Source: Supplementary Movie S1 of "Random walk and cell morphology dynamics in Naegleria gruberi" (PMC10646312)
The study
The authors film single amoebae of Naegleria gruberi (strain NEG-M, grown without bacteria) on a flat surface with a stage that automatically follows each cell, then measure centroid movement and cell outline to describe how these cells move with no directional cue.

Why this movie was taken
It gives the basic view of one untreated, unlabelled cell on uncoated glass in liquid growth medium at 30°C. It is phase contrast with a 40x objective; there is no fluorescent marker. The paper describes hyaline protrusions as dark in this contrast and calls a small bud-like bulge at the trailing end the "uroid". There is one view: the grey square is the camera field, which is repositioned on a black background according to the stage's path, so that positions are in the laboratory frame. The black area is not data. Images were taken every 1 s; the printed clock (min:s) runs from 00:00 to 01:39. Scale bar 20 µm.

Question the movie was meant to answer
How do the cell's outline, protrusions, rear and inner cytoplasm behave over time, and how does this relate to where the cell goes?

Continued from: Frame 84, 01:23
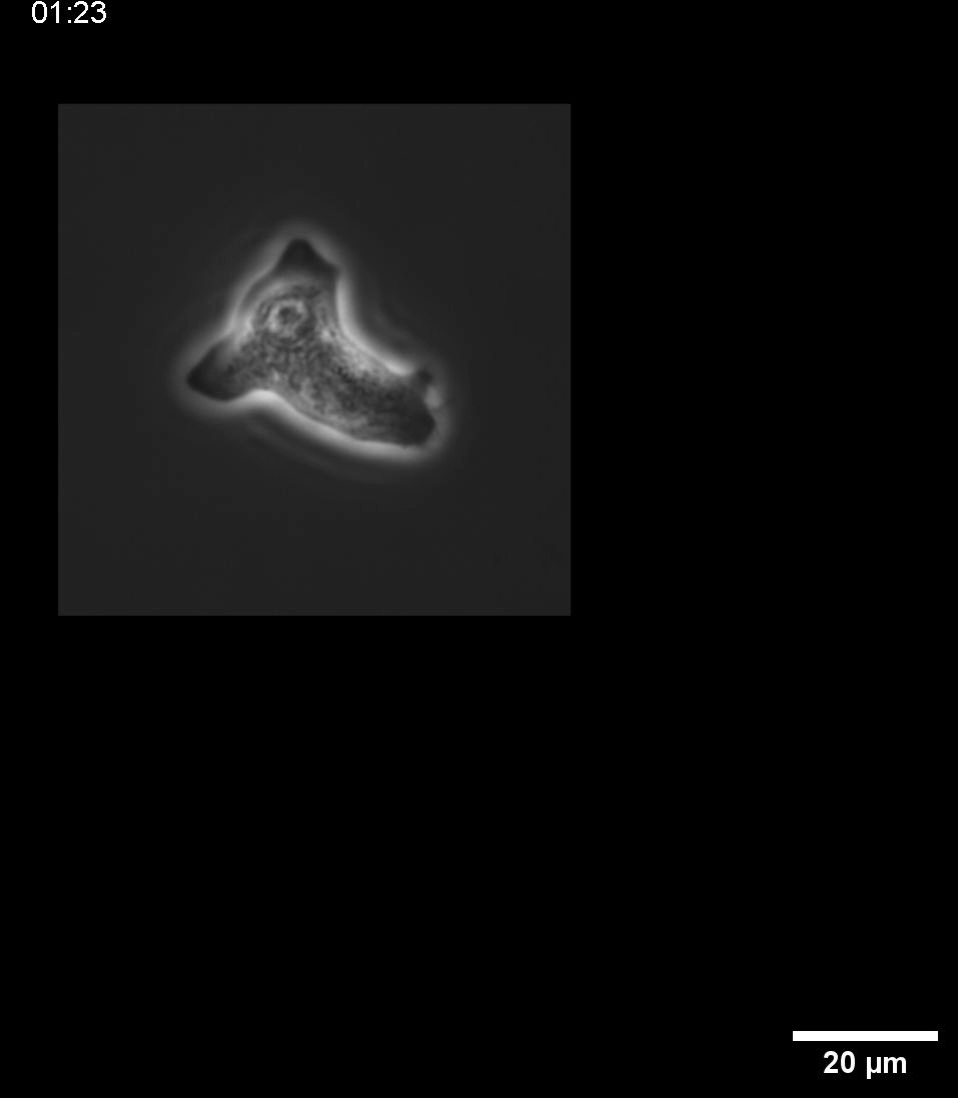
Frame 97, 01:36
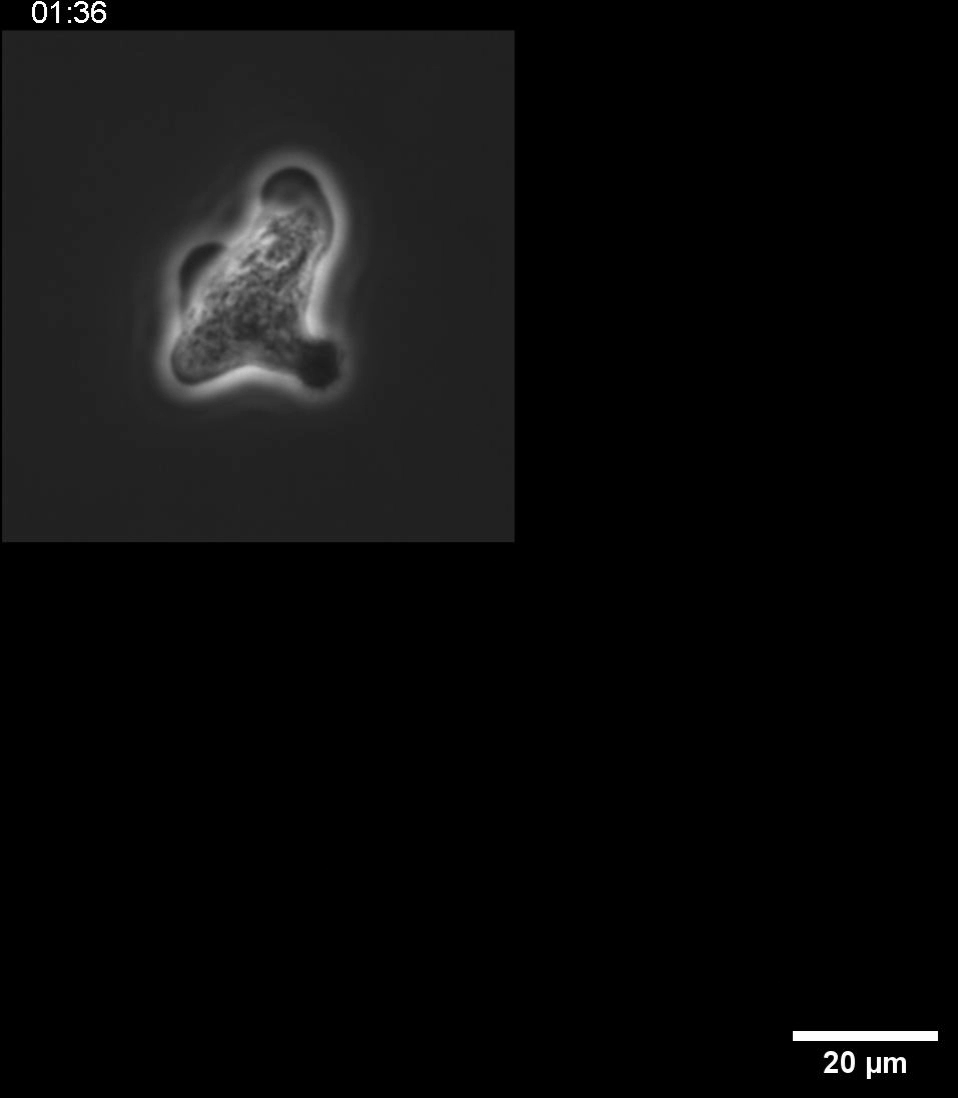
The amoeba favours the horn carrying the probable nucleus, but it also opens another front on the margin between the horns. The favoured horn advances about 10 µm, at about 0.6 µm/s until 01:32 and then at roughly twice that, behind a rounded hyaline cap. The other horn gains about 3 µm, fills with granules, loses most of its clear cap, stalls by about 01:30 and has begun to draw back, by about 1 µm, at 01:36.

The margin that I described as stalled can be reactivated: by 01:31 a thin clear strip lifts from it, and by 01:36 it is a smooth dome, sharply separated from granular cytoplasm, having moved outward at about 1 µm/s. A pressure-driven, bleb-like detachment or renewed branched-actin assembly could produce this; phase contrast cannot separate them, and other work shows that N. gruberi uses both blebs and actin-filled protrusions on flat surfaces (PMC13598255).

The rear recovers from about 01:25 to 1.2 µm/s, covering some 16 µm, absorbs the old remnant and condenses into a dark, necked uroid bud. Its contraction may raise the pressure feeding both clear domes, since the rear speeds up several seconds before the margin lifts and the favoured tip accelerates, but timing alone does not prove it.

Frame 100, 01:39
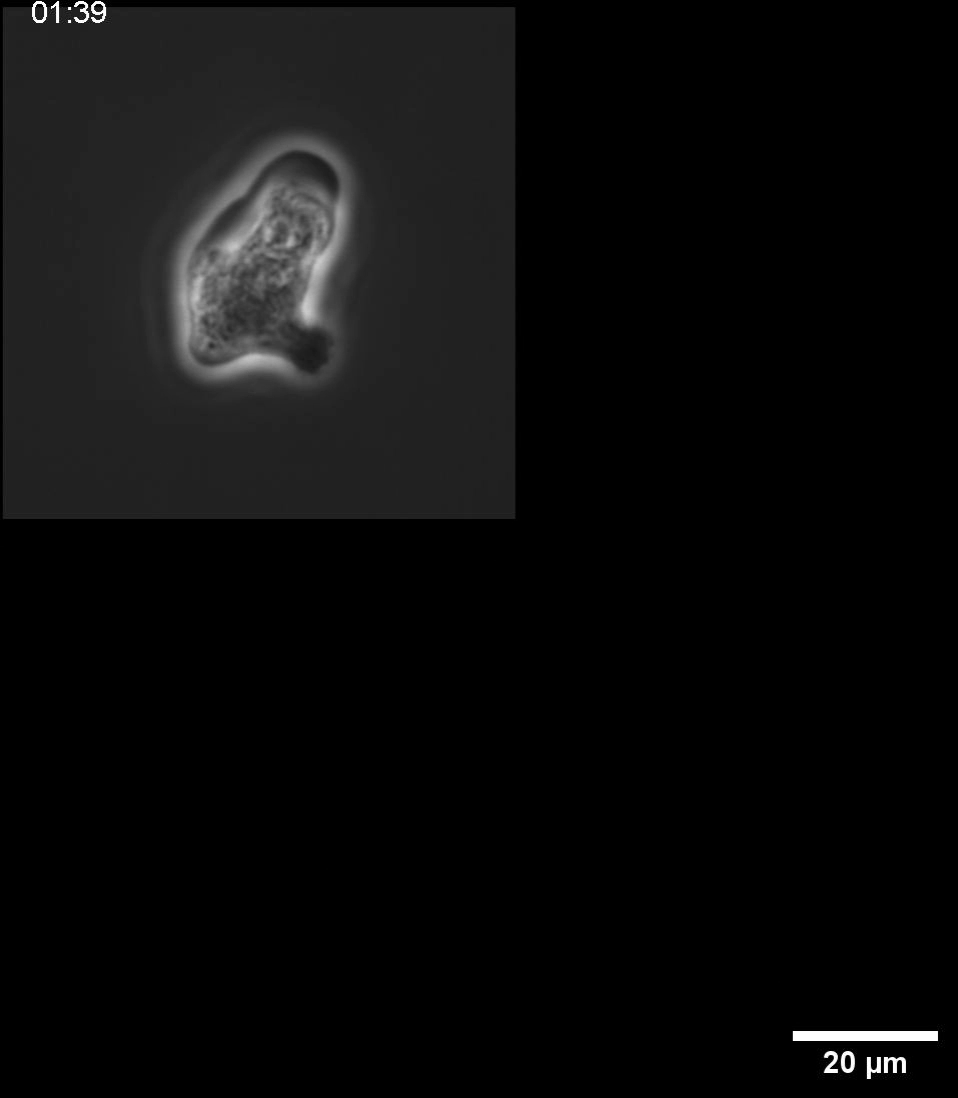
The amoeba resolves its three-front state by merging as well as competition. The new clear dome, which I had described as another front, barely advances outward. Instead it spreads along the margin, fills the concavity beside the favoured horn and by 01:39 forms an almost continuous hyaline flank with that horn's cap. Granules meanwhile fill the dome's rear part. Such fast sideways spreading, like that of the second bud near 00:28, fits pressure-driven peeling of membrane from cortex, but a spreading zone of actin assembly could do the same.

The favoured tip gains about 2 µm, mostly before 01:38, then broadens instead of lengthening. The probable nucleus follows at a similar pace, just behind the cap.

The stalled horn now withdraws about 3-4 µm, becoming a rear corner as the earlier failed pseudopod did. The uroid follows at about 1 µm/s, so the cell becomes more compact. With no cue supplied, its path has come from repeatedly splitting, merging and discarding fronts while the rear catches up.

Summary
This Naegleria amoeba moves by extending clear hyaline fronts, filling them with granular cytoplasm and drawing in its rear. Other work points to actin for protrusion and, probably, Myosin 2 for contraction (PMC12139777); neither is labelled here. Two lobes merge by about 00:04, then a new lobe replaces the flank bulge by 00:24. A second bud spreads sideways into a second front, and the two pull the cell into a Y by 00:57. The newer arm stalls and collapses between 01:01 and 01:10, while the surviving front roughly doubles its speed; the arm's remnant joins the rear. The surviving front splits into two horns by 01:23. One horn advances, the other stalls and withdraws, and a clear dome that lifts from the margin between them by 01:31 spreads into the favoured flank by 01:39. The rear moves at about 1 µm/s for most of the movie, slows to about 0.5 µm/s from roughly 01:00 to 01:23, then recovers. The cell body travels about 86 µm overall, averaging nearly 0.9 µm/s.

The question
The movie answers this clearly for one cell's outline and path, but only partly for mechanism. The cell goes where a front stays active. It turns when fronts merge (00:00-00:12), are replaced (00:24) or collapse (00:57-01:10). Clear cytoplasm usually leads and granules follow, but the retracting arm keeps its cap, so a cap alone does not predict advance. The uroid follows the combined fronts, keeps its pace even while protrusion is divided, rounds into a bud (00:57, 01:36-01:39) and can be joined by a failed front (01:10-01:23). Actin, contraction, adhesion and pressure cannot be separated. One cell cannot show how typical this is: other movies of the study show cells with several small protrusions at once.

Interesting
First, the probable nucleus enters the arm that later wins, by 00:47 and again by 01:23. It may bias the choice or simply ride with the bulk cytoplasm. Its dark centre fits the single large nucleolus of Naegleria (PMC3321029). I am fairly sure of the association, less sure of its identity, unsure of cause. A DNA dye, many branching cells and nucleus-free cell fragments would test this.

Second, the net path is fairly straight although the heading wanders: tracking the body every second gives about 89 µm of lightly smoothed path against 86 µm net, while the heading swings through about 70°, turning one way as the newer arm collapses and back afterwards. Successive turns in opposite directions, or a persistent uroid, could preserve overall direction. Confidence in the path is good, in the cause low. Many longer tracks and ablation or perturbation of the uroid would test it.

Third, clear cytoplasm repeatedly fills a concavity by spreading sideways from an existing dome, with a sharp inner boundary (00:20-00:22, 00:28-00:32, 01:36-01:39), and the last dome lifts several seconds after the rear speeds up. Contraction-driven pressure may peel membrane there, or actin assembly may spread; N. gruberi uses both blebs and actin-filled protrusions on flat surfaces (PMC13598255). Confidence in mechanism is low. Imaging membrane and F-actin together, with Arp2/3 or myosin inhibition, could distinguish them.

